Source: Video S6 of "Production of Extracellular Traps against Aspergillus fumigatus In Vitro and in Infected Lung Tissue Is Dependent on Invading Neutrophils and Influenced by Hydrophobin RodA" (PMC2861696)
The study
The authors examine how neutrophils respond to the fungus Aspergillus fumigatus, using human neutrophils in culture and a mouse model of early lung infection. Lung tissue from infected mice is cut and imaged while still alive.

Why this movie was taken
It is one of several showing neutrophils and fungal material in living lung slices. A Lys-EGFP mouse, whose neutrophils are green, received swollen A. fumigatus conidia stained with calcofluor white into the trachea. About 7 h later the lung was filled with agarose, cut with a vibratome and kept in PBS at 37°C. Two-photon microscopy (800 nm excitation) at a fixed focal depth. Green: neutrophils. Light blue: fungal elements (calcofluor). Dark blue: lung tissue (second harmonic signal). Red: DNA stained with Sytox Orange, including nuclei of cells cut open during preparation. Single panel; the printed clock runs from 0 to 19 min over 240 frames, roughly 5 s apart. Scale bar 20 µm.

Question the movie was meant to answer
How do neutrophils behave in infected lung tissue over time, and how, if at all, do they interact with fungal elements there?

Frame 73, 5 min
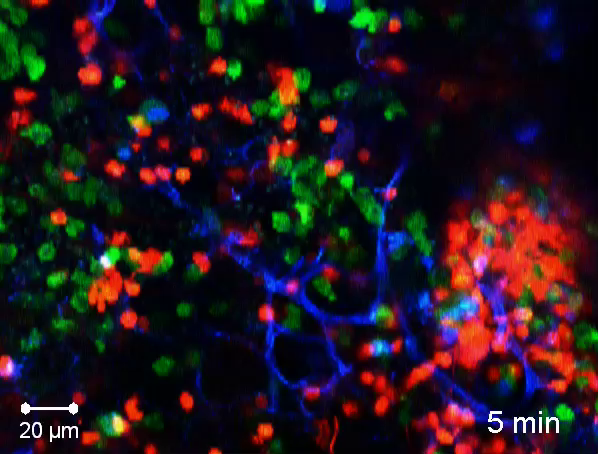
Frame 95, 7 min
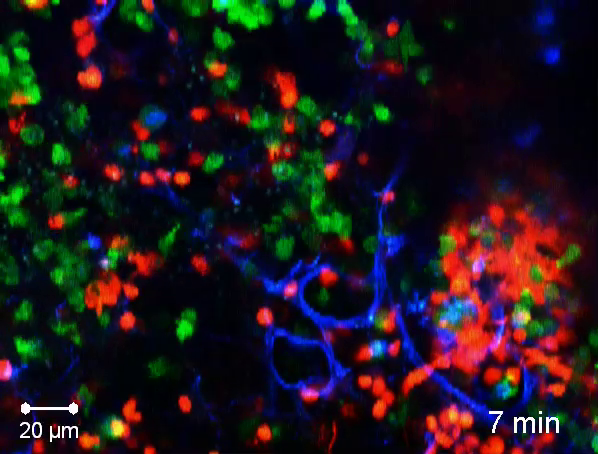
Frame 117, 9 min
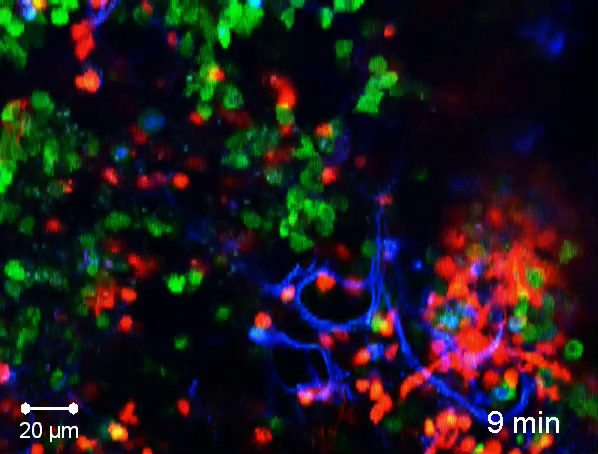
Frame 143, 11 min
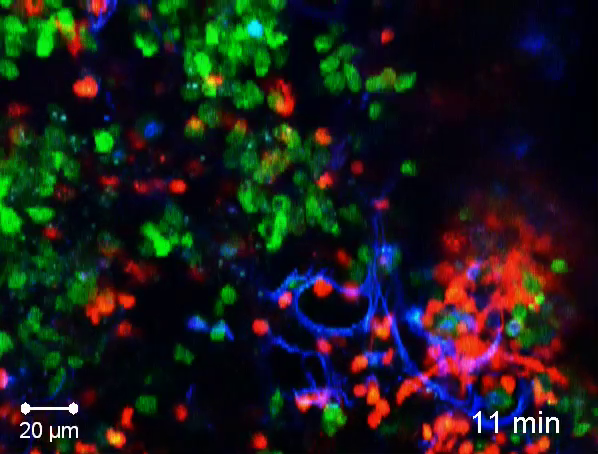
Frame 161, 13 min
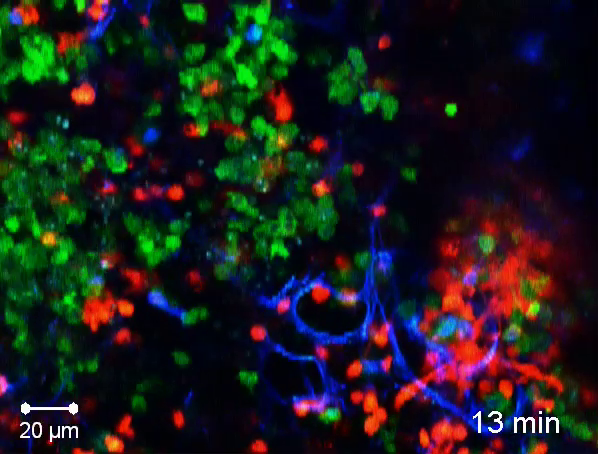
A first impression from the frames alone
Neutrophil groups condense, merge, split and loosen within minutes, without one obvious core. Frames: scattered cells form dense groups by about frames 137-170, loosen near frame 184, join into a band near 196, split again near 207 and spread by 237. Established: swarming neutrophils can relay attractants such as leukotriene B4 and can also shut their response down. Inference: several competing, short-lived centres may exchange cells here. Focal drift and tissue sliding affect the apparent counts, but neighbours also rearrange inside the groups.

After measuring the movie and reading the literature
Neutrophil groups build up, then focus slips away
Immune cells really do become crowded into dense groups in this one infected lung slice, but the later joining, splitting and loosening of those groups happens while the tissue slides and the imaged layer seems to change, so it cannot be read as rival gathering centres forming and dissolving.

Three tests this claim needs cannot be run: there is no z-stack, no uninfected slice and no leukotriene blockade. What follows concerns one plane of one slice.

Neutrophils do become crowded. In the upper-left window detected cells climb from 39 to 145 between frames 1 and 193, and the share of green in dense zones climbs from zero to two thirds. Much of the early rise happens while the tissue is well registered, and cells move faster than the dead nuclei around them. The crowding is largely more cells in the plane: cell spacing relative to random barely tightens. The source paper already reports swarm-like accumulation in this video's legend, and Fig. 5D shows the groups at 11 minutes.

The first reader adds a cycle: condense, loosen at 184, join at 196, split at 207, spread by 237. There is no loosening at 184; the dense share peaks then (0.68). Joining and splitting are visible by eye, but the number of groups depends on the threshold, and it happens while the tissue pattern is changing quickly: tissue resembles itself 48 frames later at 0.79 early but about 0.1 from frame 153. The simplest reading is a plane slipping through a thick mass of cells; that depth change is inferred.

Do cells converge? With dead nuclei and synthetic films as controls, there is weak net convergence before frame 170 (0.37 um/min, CI 0.09-0.63), clear in only one of three sub-windows, the first. Of 21 cells gained by the central group in frames 100-160, net 10 are tracked across its border. The left group gained 15 in frames 130-160 with a net of only one crossing, so depth or linking matters even in the growth phase. During the claimed loosening, merge and split, green cells converge no more than dead nuclei; at 205-239 there is inward motion, if anything. The test is poor at detecting divergence, so dissolution cannot be excluded (all). Also against a pure focus account, green patterns changed considerably early on, when tissue was stable.

The absence of a core is fair for this plane only. Specks overlap the groups but mostly neither predict nor hold their places, although late groups do correlate with some early specks.

None of three related movies shows groups that merge and split; two have too few cells to test it. Transient swarms are an established behaviour, and stop and feedback mechanisms are described. Competing centres, relay and shut-down are untested. The residue is one contour merger at frames 124-138, not matched by a drop in group number.

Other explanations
1. Several short-lived attractant centres that exchange cells (first reader; ~12%). For: more than one group, weak early convergence, motile cells, one contour merger at 124-138. Against: in frames 170-205 net motion is 0.12 (CI -0.60 to 0.79) and -0.04 (-0.96 to 0.93), no more than the red control; no divergence measured, though the test is weak for it. Relay and shut-down are untested.
2. Local fungal particles as diffuse cores (~10%; may coexist). For: small blue-cyan specks overlap green density (r 0.25-0.53 at the same time) and 28-67% lie on green from frame 73 on, against 17-38% cover; the paper says the hypha goes to the left accumulation. Against: early specks do not predict later groups (green at 160 versus specks at 30 and 60: -0.12, -0.02), and 3-px persistence over 12 frames falls from 0.54 at frame 40 to 0.08 at 160. But green at 210 does correlate with specks at 30 and 60 (0.29, 0.41), so this is not excluded; nor is a core out of plane.
3. Fixed airspaces filling with cells, giving group outlines (~10%, inference; may coexist). Neutrophil-poor patches stay around the row of red nuclei through about frame 207; no wall stain closes them.
4. Pure tissue drift with no cell movement (<3%): green moves 3.4 versus red 0.9 um/min, and counts rise while tissue is stable.

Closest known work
Nearest: PMC2861696 (opened), the same film; reports swarm-like accumulation. Left over: only the merging, splitting and loosening, of which one contour merger survives here. 
PMC11493610 (opened in passages, review): summarises the 2008 Toxoplasma work: swarms as dynamic clusters, transient or persistent, seen in >30 conditions including fungal infection. Same: short-lived neutrophil groups in living tissue; differs: different pathogen, no data on this lung slice. 
PMC10777075 (opened in passages): cell-intrinsic stop mechanism, calcium/LTB4 waves, ROS feedback, and the difficulty of resolving cells in dense tissue swarms; in vitro targets rather than lung. 
PMC7372224 (opened in passages): zebrafish wound swarms with a defined core. 
PMC12636483 (opened in passages): swarming against Mucorales with mouse lung infections; different fungus. 
PMC7184738, PMC9576560, PMC8298094 (abstracts only): swarming to Candida clusters, LTB4 in swarming to fungi, pioneer cells. 
The 2008 primary paper and a 2010 lung imaging paper I tried to open were not in the open collection.

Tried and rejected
Connected-component counts as a merge/split readout: depend on threshold. Forward-only up-gradient velocity and pair approach looked convergent in most windows, but a forward-only measure can be biased by position noise and linking, so it was replaced by a forward/backward test with synthetic and dead-nuclei controls. Track start/end budgets at frames 220-239 are biased because tracks under 12 frames were dropped. Specks as stationary cores: weak and mixed. Speeds are underestimates in dense areas (9 px link limit) and should not be compared with the paper's ~10 um/min. Left-region lateral drift correction after ~frame 160 is unreliable: red nuclei still move ~1.3-2.1 um/min downward relative to it. Not run: z-tracking (no stack), receptor blockade, uninfected slice.

